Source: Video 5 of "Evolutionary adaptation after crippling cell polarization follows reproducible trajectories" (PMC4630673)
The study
The authors delete BEM1, a cell polarity gene, from budding yeast (Saccharomyces cerevisiae, W303 background), let populations evolve by serial dilution for 1000 generations, sequence them, and rebuild strains with different combinations of mutations to compare how they polarize. Bem1 is a regulator of the small GTPase Cdc42; it recruits Cdc42 and its activator Cdc24 to the membrane.

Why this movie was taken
It is one of a set filmed under identical conditions, with the same image size and intensity values, for wild type and several mutants. The cells here are bem1∆ (label "bem1" in the frames). The single grey channel is Spa2-Citrine, which marks the polarity site and the cytokinetic ring. Cells grow in a micro-fabricated channel with constant medium supply. Each frame is a maximum projection of seven spinning disk confocal slices 1 µm apart, taken every 2 min; the printed clock (hh:mm) runs from 00:00 to 08:00. No scale bar is shown.

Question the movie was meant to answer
When, where and in how many places does Spa2 concentrate in bem1∆ cells, and how does this relate to budding?

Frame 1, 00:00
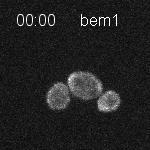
Each budding yeast cell must choose one place on its cortex to build a bud. Normally, active Cdc42 gathers there in late G1: Bem1 holds Cdc42 and its activator Cdc24 together, so active Cdc42 recruits more of its own activator, and one cluster outcompetes the rest. Cdc42 then directs actin cables, septins and secretion to that spot. Spa2, a scaffold of the polarisome that helps the formin Bni1 organise actin cables, concentrates at the site and bud tip and later moves to the neck for cytokinesis, so Spa2-Citrine reports both steps. Without Bem1 this feedback loop is broken, and the movie asks whether cells can still focus Spa2, in how many places, and whether a bud follows.

At the start, none of the three bem1∆ cells has an established polarity site: no bud, compact Spa2 patch or neck ring is visible. Spa2 is spread through each cell, with only broad, weak enrichments along the cortex, at both ends of the large oval cell and on the free flank of the small right-hand cell that is turned toward the left cell. These may be loose, competing clusters, although vacuoles excluding Spa2 could also make the rim look brighter. The middle cell's large size probably reflects continued growth during delayed budding, but its history is unseen.

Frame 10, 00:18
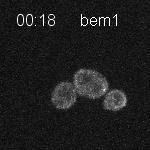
The bem1∆ cells can gather Spa2 but do not hold it. The small right-hand cell sharpens its broad enrichment into a bright cortical patch by 00:02, which dips at 00:08, recovers at 00:10 and is near background by 00:12. At 00:14 a new, weaker patch appears on the opposite flank of the same cell and is also gone by 00:16. The large cell's Spa2 forms a crescent at the end nearest that cell, gone by 00:06. The left cell shows a compact patch on its outer side only at 00:04, too brief to call an established site. This focusing and dispersal weakens my suggestion that vacuoles alone brightened the rim.

Probably some Cdc42 activation and Spa2 recruitment persist without Bem1, but feedback is too weak to keep a cluster alive, so Spa2 returns to the cytoplasm. Patches could also drop below detection; bleaching would not erase them so locally. No bud has emerged, though the small cell's cortex is slightly pointed at its first patch. At 00:18 the large cell has a new small spot at the same end, perhaps another attempt at a favoured region.

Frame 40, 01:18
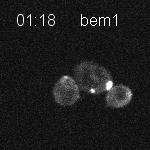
The large bem1∆ cell has now polarized strongly, but in two places. Its earlier spot brightened at 00:20, flickered until 00:32 and was lost, leaving Spa2 dispersed to about 01:10. A new spot appears at the same end at 01:12, and by 01:18 a large, intense cluster sits there beside the small cell, with a smaller one on its flank. Its cytoplasm has lost about a quarter of its signal since 01:10 while its neighbours' has hardly changed, so Spa2 has probably moved from a shared internal pool to the two sites; bleaching would not spare the neighbours. The late, abrupt switch suggests that Bem1-independent Cdc42 activation can still amplify past a threshold, as locally recruited Cdc24 can in other yeast cells when Bem1 feedback is apparently inactive (PMC5536948), but competition has not yet left one winner. The larger cluster could already fill a tiny bud, but no clear outgrowth is resolved.

The small cell, which has grown visibly, builds a patch on its outer flank, opposite its first one, so its polarity site has relocated. It holds from 00:40 to 01:08, falters at 01:10 and is back by 01:12, without budding. The left cell shows only a weak new patch at a slightly pointed end, too recent to judge.

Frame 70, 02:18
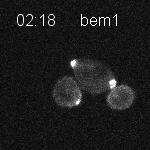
The large bem1∆ cell can let one Spa2 site win, but cannot keep it as the only one. The flank cluster is gone by 01:24, leaving the site beside the small cell alone, so competition does operate without Bem1, though over about 8 min against about 1.5 min reported in control strains (PMC4728132). That site elongates along the cortex until 01:38, then loses nearly half its area by 01:48, as the cytoplasm brightens and Spa2 rises broadly at the opposite end. By 01:54 a second intense cluster stands there, dips at 02:00 and 02:08, and persists with the first to 02:18. Spa2 released by the first site probably fed the second, though new synthesis could contribute. Both ends have become more pointed, suggesting that secretion is split between them, but no bud with a clear neck is resolved.

The left cell's cluster forms on the side facing the large cell at 01:20, is intense from 01:22 to 01:28 and disperses by 01:36. It flashes back there at 02:08 and lies farther along the cortex by 02:16 to 02:18. It either wanders or is rebuilt nearby. The small cell loses its outer patch after 01:40 and keeps enlarging unbudded, consistent with growth continuing while polarity fails.

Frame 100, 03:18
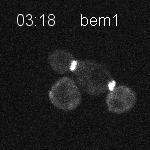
The large bem1∆ cell has finally budded, and only its newer site, at the end away from the small cell, made the bud. Spa2 moves outward with the emerging bud at 02:28 and caps its tip at 02:38, then disperses through it by 02:48. The bud becomes rounder and enlarges, consistent with the known switch from tip-directed to isotropic growth. Its Spa2 stays brighter than the mother's, probably because the narrow neck slows exchange. Between 03:08 and 03:18 the bud dims as Spa2 concentrates in a bar across the neck, marking the cytokinesis site; separation is not yet shown. Later steps can therefore proceed without Bem1 once a bud forms.

The older site persists throughout without an enlarging bud, even while the bud-tip cluster disperses. It may be a stalled bud or a trapped polarity site.

The left cell loses its patch by 02:48 and shows only a faint new one on its outer side at 03:18. Neither neighbour has budded.

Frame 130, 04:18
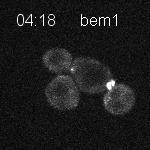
The large bem1∆ cell now appears to complete division at its budded end. The Spa2 bar across the neck becomes a rounder spot by 03:28 without losing area, so it does not report ring constriction; in other yeast, Spa2 reaches the neck shortly before the actomyosin ring contracts but does not shrink to a dot with it (PMC5895073). It starts to break up at 03:38, stays bright until 03:44 and fades by 03:48. By 03:58 a dark gap parts mother and daughter, with Spa2 on both sides of it at 04:00 to 04:08, although complete wall separation cannot be proved from Spa2 alone. Both cell bodies brighten slightly by 04:18, probably because released Spa2 returns to each cytoplasm.

The mother's other site stays intense through all of this, so it escapes whatever disperses Spa2 at the neck. Two lobes, briefly resolved near 02:16, are plain again by 04:08, perhaps a cluster splitting along the cortex or Spa2 on both sides of a tiny, stalled bud. It still has no enlarging bud.

A weak enrichment in the daughter beside the old neck at 04:08, and a small spot on the mother's side at 04:18, may be new attempts at polarity or division remnants. The left cell's faint patch flickers off at 03:28, returns at 03:30 to 03:32 and is then lost; neither neighbour buds.

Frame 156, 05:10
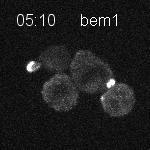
The newborn daughter now polarizes once and buds promptly, while older, larger neighbours still fail. Its Spa2 gathers loosely at the end away from the old neck at 04:26, focuses into one patch by 04:34, rides outward on a small bud by 04:52 and caps a larger bud's tip by 05:10. The daughter's body dims as this happens, so its Spa2 pool is probably drawn to the bud. Size alone therefore does not decide who buds; without Bem1, crossing the threshold is probably partly chance.

The mother again fails to hold new sites. Her spot beside the old neck is brightest from 04:20 to 04:24, weakens and flickers, and is gone by 04:36. Two adjacent clusters then arise on her flank from 04:42, are intense from 04:48 to 04:54 and have nearly vanished by 05:04, leaving an angular bulge, perhaps from brief local growth. Her long-lived site outlasts both, still without an enlarging bud, and may drain Spa2 and polarity factors from rivals.

The left cell makes a one-frame spot on its outer side at 04:24 and a weak one near there at 04:44, and the right-hand cell has a small new spot at 05:10; neither has budded.

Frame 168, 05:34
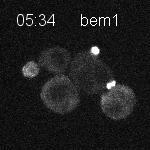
The large mother is making its second bud, and once a new site takes hold it acts fast. Its cortex shows no cluster there at 05:14, a thin patch on its free side at 05:18, beside the bulge left by the failed pair, and an intense one by 05:22. By 05:34 the Spa2 fills a small, round outgrowth beyond the mother's outline, while her cytoplasm dims, so the site is probably drawing on her shared pool. Waiting for a stable cluster, rather than building the bud, therefore seems to be the slow step without Bem1. Her two-lobed older site stays intense and still makes no enlarging bud. This weakens my suggestion that it starves rivals: at most it slows them.

The daughter's bud begins to lose its tip cap at about 05:18; patches linger toward its outer side until 05:28, and by 05:34 Spa2 is spread through a rounder, larger bud, repeating the earlier switch toward isotropic growth. No neck bar is visible yet.

The right-hand cell's spot broadens by 05:18, disperses, and returns weakly in the same region at 05:32 without holding. Neither it nor the left cell buds.

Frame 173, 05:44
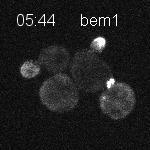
The mother's second bud is now growing from its tip. At 05:34 Spa2 filled the outgrowth; by 05:40 it forms a cap over the outer end with a dimmer base behind it, and by 05:44 the bud is clearly larger with the cap still at its front. Spa2 probably stays with active Cdc42 and Bni1 there, where actin cables deliver secretory vesicles, while new bud wall accumulates behind. The cap sits slightly to one side, so growth may be skewed that way. This bud repeats the first one's early sequence, so apical growth also works without Bem1.

The mother's older two-lobed site remains intense without enlarging, so two Spa2 sites still coexist but only one drives visible growth. The daughter's bud enlarges slightly with Spa2 dispersed and no neck bar.

The right-hand cell shows a weak enrichment on its side facing the other cells, which flickers and is a small spot at 05:44, too weak to call established. The left cell shows no site.

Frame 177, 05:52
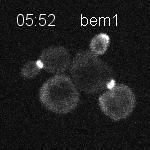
The daughter's bud has switched from growth to cytokinesis, within minutes. Spa2 is still spread through the bud at 05:46; a faint speck marks the neck at 05:48, a bright bar by 05:50 and a rounder, intense focus at 05:52. The bud dims over the same frames to about a third while the daughter's body hardly changes, so the neck Spa2 probably comes largely from the bud. In wild-type yeast Spa2 reaches the neck at about mitotic exit, as Cdk activity falls and shortly before the actomyosin ring contracts (PMC5895073). It comes about an hour after the bud appeared, against roughly 45 min for the mother's first, so the cycle after budding runs fairly normally without Bem1.

The mother's second bud keeps enlarging, but its cap weakens between 05:48 and 05:52 as Spa2 spreads around the bud, probably beginning the shift toward isotropic growth. Her older site holds its intensity but still drives no bud.

The right-hand cell's inner spot brightens at a slight point by 05:50, then disperses by 05:52: another failed focus. The left cell shows none.

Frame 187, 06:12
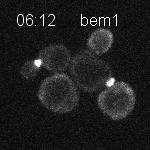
The mother's second bud completes its switch from tip growth to growth all round. Its cap is gone by 05:56 and only small, shifting patches remain at 05:58; by 06:12 Spa2 is spread through the bud and along its rim. The bud widens more than it lengthens and becomes rounder, as expected if secretion is no longer focused on the tip. In wild-type yeast, Cdk1 with mitotic cyclins drives this switch. It comes 20 to 25 min after emergence, much as in her first bud, so this timing still looks orderly without Bem1.

The older site shares her cytoplasm yet stays intense and two-lobed while the bud loses its cap. Ignoring the same signal again favours a trapped assembly over a normal polarity site.

The daughter's neck keeps its bright focus for over 20 min while her bud stays dim; cytokinesis is not visibly finished. Her body brightens slightly. Neither neighbour holds a patch: the right-hand cell's small spot at 06:02 is lost.

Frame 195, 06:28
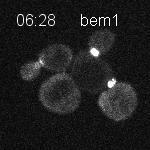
The mother's second bud now enters cytokinesis while the daughter's neck releases its Spa2. In the mother's neck, two specks appear at 06:22, probably the edges of a ring seen side-on, and become an intense bar by 06:24. The bud dims to about half at the same time while the mother's body hardly changes, so the bud again appears to be the main source. This comes about 50 min after emergence, close to her first bud's timing, so the post-budding cycle stays regular without Bem1.

The daughter's neck focus, bright for about 30 min, elongates by 06:22 and breaks into weak remnants by 06:26. Her bud brightens by 06:28, probably because Spa2 returns to its small cytoplasm. Cytokinesis is probably ending, but no clear gap shows yet. A patch beside her neck at 06:20 and another on the side facing the mother at 06:26 both fade, so neither is an established site.

The mother's older two-lobed site persists without a growing bud; neither neighbour polarizes.

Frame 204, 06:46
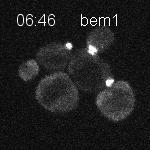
The daughter completes her division and almost immediately polarizes again. Her neck Spa2 condenses into one spot at 06:32, is faint by 06:34 and gone by 06:36, leaving a dark gap from her own former bud. Meanwhile small flecks on her side toward the mother at 06:32 give way to a single patch by 06:34, intense by 06:36. By 06:44 to 06:46 it projects beyond her outline, probably in a tiny bud. Her body dims but the newly released cell does not, consistent with separate cytoplasms and recruitment from her own pool. Neck Spa2 disappears just as the new site grows, so freed protein may have helped.

The site lies opposite the last neck, near her birth end. That rapid success, beside two cells unbudded for hours, again suggests a threshold crossed partly by chance, though inherited state may matter.

The mother's neck focus becomes lobed by 06:44, perhaps starting to disassemble. Her older site persists; neither neighbour polarizes.

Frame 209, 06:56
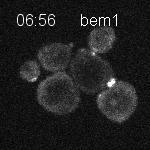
The daughter's new site collapses before her bud can enlarge, so strong polarization does not guarantee a bud without Bem1. Her patch is still intense at 06:50, smaller at 06:52 and gone by 06:54, leaving a dim nub while her body brightens. The protein has therefore probably returned to her cytoplasm rather than drifting out of view. Cdc42 feedback may have failed, or a timed switch may have dispersed Spa2 too early. Calling this site a rapid success was premature, although the nub suggests brief outgrowth and could still resume growing.

The mother's second cytokinesis is finishing. Her neck Spa2 separates into two parallel bars by 06:48, probably one on each side of the division plane, and only small remnants remain by 06:56. The released cell brightens, consistent with regaining its share, while the mother stays dim and keeps her older site intense.

The smallest cell gathers a weak patch facing the left cell; a faint spot in the right-hand cell is too brief to judge.

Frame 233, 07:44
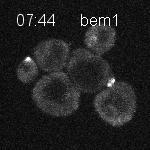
The smallest cell, whose mother's neck lost its Spa2 just over an hour ago, now holds a polarity site but is slow to turn it into a bud. Its patch facing the left cell is gone by 07:04. By 07:12 a lobed patch has formed on its side toward the daughter. It streaks along that flank at 07:20, almost fades at 07:22, then refocuses at one end by 07:24 and stays there to 07:44. The end becomes pointed, so secretion is probably concentrated there, but no neck is resolved after about half an hour. A site that wanders first may spread new wall into a taper rather than a bud.

The daughter tries again on her side toward that cell, with a compact patch strongest at 07:00 and lost by about 07:10, and makes a one-frame spot at 07:16. Her earlier nub did not resume growth and is absorbed into a rounder outline, so it was probably a bulge rather than a true bud.

The mother's last neck Spa2 is gone by about 07:16, and only her two-lobed site persists; her newly released daughter has no established site. The right-hand cell loses another patch after 07:12; the left cell enlarges unpolarized.

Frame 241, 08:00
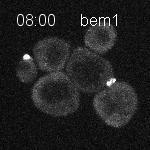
The smallest cell finally appears to turn its polarity site into a bud. Its Spa2 stays at the pointed end through 07:58, intensifying from about 07:54, and by 08:00 forms a bright, rounded projection beyond a slight constriction while the body dims, so the site is probably drawing on the cell's own pool. This comes over 80 min after its mother's neck lost Spa2, and weakens my suggestion that early wandering would leave only a taper. With the movie ending here, growth beyond a small bud is not shown.

The daughter makes another failed focus: a small spot on her free side appears by 07:46, peaks near 07:50 and is gone by 07:58, about the same short life as earlier failures. The mother's trapped site remains intense without an enlarging bud, more than six hours after it formed. The left and right-hand cells never budded in eight hours. Without Bem1, Spa2 can still focus, but late, at shifting or multiple places, and only some sites become buds.

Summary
Budding yeast normally uses Bem1-assisted positive feedback to focus Cdc42, and with it Spa2, at one bud site. In these bem1∆ cells Spa2 still focuses, but unreliably. Early patches formed, dispersed and, in the right-hand cell, moved to the opposite flank (00:02 to 00:40). The large cell then built two intense clusters at 01:18, lost one by 01:24, and added another at its opposite end by 01:54. Only that later site budded (02:28): Spa2 capped the tip, spread through the bud, formed a neck bar (03:18) and dispersed as the cells appeared to separate (about 03:58). The mother's second bud (about 05:34) and her daughter's bud (by 04:52) repeated this sequence. The smallest cell, born from the daughter, apparently began a bud at 08:00; the mother's second daughter had not. The left and right-hand cells made only transient patches, lasting minutes to about an hour, and never budded, while growing roughly 1.6- to 1.8-fold in diameter. Without Bem1, weak feedback probably makes establishing a stable site the unreliable step; later steps run fairly normally.

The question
Partly answered. Spa2 concentrates late and irregularly: the first bud appears at 02:28, whereas two cells never bud in eight hours. It concentrates at cell ends, flanks or near old necks, often in one place but sometimes two or more (01:18, 01:54 to 02:18, 04:52, 05:44). Many patches vanish without budding. In the observed buds an intense cluster precedes or accompanies emergence (02:28, 04:52, 05:34, 08:00), yet intensity is insufficient: the daughter's strong site collapses at 06:54 and the mother's persistent one never makes an enlarging bud. Spa2 later marks necks (03:18, 05:52, 06:28). In the companion wild-type movie, unbudded cells also show brief spots and one cell holds a single intense site for at least an hour and a half before its bud is plain, so flicker and delay alone do not identify the mutant; rival intense sites and strong sites that fail are more telling. Few cells and unseen earlier histories limit generality.

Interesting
1. The mother's site, mostly two-lobed, persists from about 01:12 to 08:00, through two divisions that clear Spa2 elsewhere. It could be an arrested bud, an aggregate uncoupled from Cdc42, or a polarity site that escapes dispersal, as Cdc42 clusters do in mitotically delayed haspin mutants (PMC7308332). Persistence is certain, its nature is not. Imaging active Cdc42, septins and cell wall, with photobleaching of Spa2, would separate these.

2. The newborn daughter buds within about an hour, while larger neighbours fail for eight hours. Chance, inherited factors or dilution of polarity proteins in enlarged cells could explain this. Confidence is low with so few cells; relating birth size, age and Cdc42 concentration to budding in many lineages would test it.

3. Neck Spa2 appears about 45 to 60 minutes after each of three buds emerges, although waiting before budding varies widely. Two buds in the companion wild-type movie took roughly 40 to 85 minutes, with emergence hard to time, so the intervals overlap. The post-budding clock may be largely Bem1-independent. Confidence is moderate; timing many buds in both strains with a mitotic exit marker would test it.

